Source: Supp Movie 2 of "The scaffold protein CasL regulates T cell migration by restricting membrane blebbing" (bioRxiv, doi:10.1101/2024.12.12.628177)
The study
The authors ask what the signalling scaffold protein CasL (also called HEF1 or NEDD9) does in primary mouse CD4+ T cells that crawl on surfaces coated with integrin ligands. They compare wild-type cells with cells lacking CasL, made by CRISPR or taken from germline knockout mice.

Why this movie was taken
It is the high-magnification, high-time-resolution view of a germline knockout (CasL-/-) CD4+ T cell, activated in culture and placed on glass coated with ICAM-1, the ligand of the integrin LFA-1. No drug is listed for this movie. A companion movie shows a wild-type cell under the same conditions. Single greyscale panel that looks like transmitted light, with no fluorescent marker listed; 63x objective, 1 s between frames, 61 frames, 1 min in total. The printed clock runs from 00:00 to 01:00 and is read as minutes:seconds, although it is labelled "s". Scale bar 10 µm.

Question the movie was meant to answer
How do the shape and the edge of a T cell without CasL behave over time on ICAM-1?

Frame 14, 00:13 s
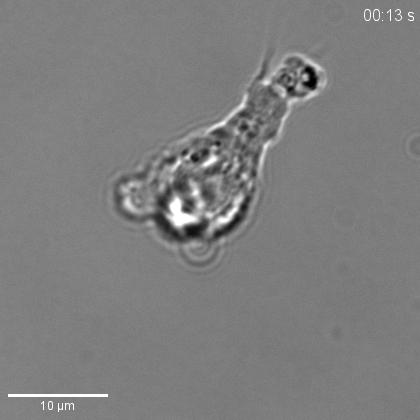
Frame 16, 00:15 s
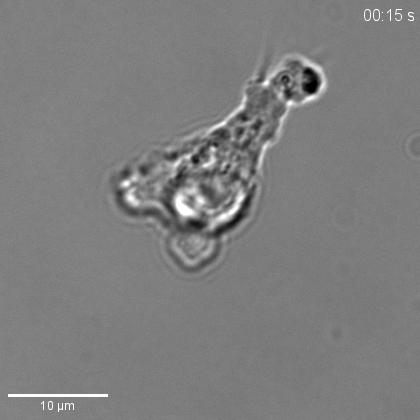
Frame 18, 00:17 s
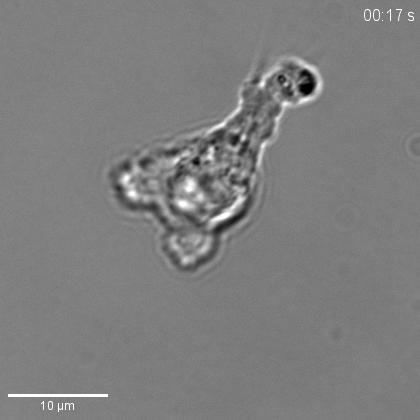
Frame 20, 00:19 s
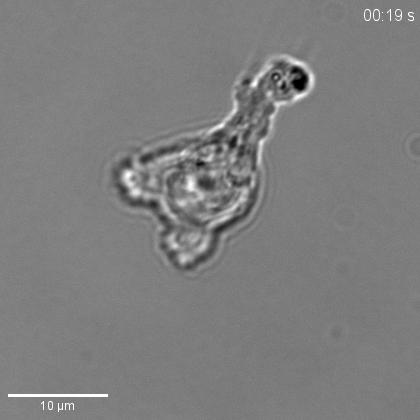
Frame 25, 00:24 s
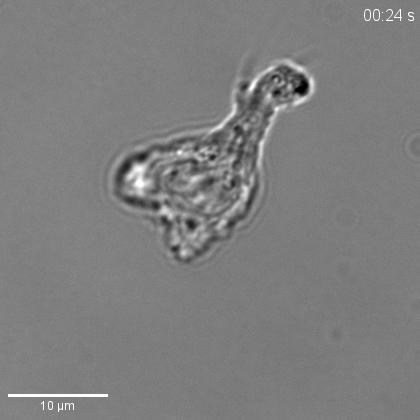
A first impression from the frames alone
The leading tip fires about every 15 s, suggesting a local refractory cycle. Tip bursts fall near 00:13, 00:29, 00:43 and 00:58, giving intervals of about 16, 14 and 15 s. Each burst is followed by stall, filling and crumpling or tightening before the next one at nearly the same site. Cortex regrowth and contraction after bleb expansion are established steps. My inference is that their combined duration sets a local recovery time, so the tip acts like a relaxation oscillator. Four events are few, and the timing uncertainty is about 1 s. This is separate from the question of a travelling wave, because a local clock needs no propagation.

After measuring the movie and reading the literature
Four tip blebs about 15 s apart
In one T cell lacking CasL, four membrane blisters popped at the front at near-even 15-second gaps, but each was offset from the one before, and four events in one cell cannot show that a timer is at work.

The decisive tests of a local bleb clock, many intervals at fixed patches, more cells and altered cortex repair, cannot be run on these movies. What can be tested leans against a clock.

The observation is four events in one cell. This T cell lacks CasL and its front advances by blebs, patches of membrane that pop out within a second or two. Edge tracking gives tip steps above 1 µm per frame at frame 14, frames 29-30, frames 44-45 and frame 59 only. The same bursts survive three mask thresholds and are plain by eye; background and frame order are clean. A cruder mask-free box detects only the third. The gaps are 16, 14 and 15 s.

The site is less constant. All three successive pairs overlap by less than half of the smaller patch, while the first and third overlap by 0.76, so that piece of edge fired again at 30 s. Retraction came before two of three repeats; the fourth bleb popped from the flank of a third that was still extended.

Four random onsets in a minute are this even in 1.9% of draws. A minimum spacing of 8-12 s raises that to 5-10%, and picking a site from nine events afterwards gives 7%. A dead time would do; an oscillator is not required. Blebs elsewhere on the cell are irregular. The one other blebbing cell, movie 3, has front bursts 3 and 5 s apart and then none that is clear as it retracts. The three remaining movies show lamellipodia and no bleb train in the frames viewed; wild-type has a single side bulge.

Do successive blebs avoid the last site? Shuffling the order of the four patches gives overlap this low in 42% of orders, and alternation in 10 of 24. I therefore lower the two-patch alternation idea and drop any claimed tendency.

My reading is ordinary repeated blebbing at a weak front. The mechanism is untested: no actin marker in this movie. The paper counts blebs and, by my match, pictures two of these tip blebs about 14-15 s apart in Fig 3A; I found no interval analysis in the passages and figures opened. The nearest known work models cyclic blebbing in which retraction starts the next bleb (PMC4632591), and repeated leading-edge blebs are known in T cells low in Arp3 (PMC7028084). Only the intervals in this one cell are new.

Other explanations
(1) Local relaxation oscillator with refractory time set by cortex repair (first reader): about 12%. For: even gaps, crumpling between bursts. Against: the A-C patch recurs at 30 s, D pops from the flank of an unretracted C, 3 intervals, movie 3 gaps 3-8 s. A plain dead time raises the chance probability to 0.05-0.10 without a clock.
(2) Alternation of two neighbouring patches, each blocked by its fresh bleb: about 6%, lowered. For: right-left-right steps, A-C overlap 0.76, and a uniform-placement model with assumed width gives low successive overlap at P=0.012. Against: that model depends on my chosen sector and bleb width; random order of the four observed positions alternates in 10 of 24 orders (P=0.42); B-D overlap is only 0.20.
(3) Whole-cell pressure cycle: about 7%. Non-tip blebs cluster loosely at frames 27-39 and share no 15 s phase. Pressure was not measured.
(4) Imaging artefact: about 1%; checks speak against it.
The remaining few per cent is for causes not considered.

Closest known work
Nearest: PMC4632591 (opened, passages): calls blebbing oscillatory, describes expansion, cortex re-forming, retraction and the process beginning again, takes about 1 min as a characteristic cycle, and suggests retraction raises pressure and triggers the next bleb, possibly before the last has fully retracted. Same: the cyclic idea. Differs: a model, no T cells, no 15 s interval.
PMC7028084 (opened, passages): Arp3-knockdown mouse CTLs with more than 600 leading-edge blebs tracked, expansion 19 s, retraction 32 s, actin arriving after membrane. Same: repeated leading-edge blebs in primary T cells. Differs: another gene, slower blebs; no inter-bleb interval in the passages read.
PMC5532237 (opened, passages): Dictyostelium blebs favour concave flanks of pseudopods. Differs: no clock; curvature was not measured here.
PMC9337749 (opened, passages): re-formed cortex contraction can drive retraction or a consecutive bleb.
PMC3989058 (opened, passages): bleb life cycle.
Left as new: only the 16/14/15 s intervals in one CasL-/- cell.

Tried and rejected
A mask at threshold 6 leaked at the lower left and faked steps there; redone at 7, 8 and 10. A raw-difference box at the tip detects only burst three. Mask events in movies 1, 4 and 5 are dominated by faint lamellipodia flickering in and out of the mask (up to 44 µm²), so frames were judged by eye instead. 'Next bleb beside the last' as a tendency failed the order test (P=0.42) although a uniform-placement model gave P=0.012; the latter hangs on assumed widths and is not relied on. My earlier 'one in eight' for alternation is replaced by 10 in 24. The CV interval assumes normal gaps.

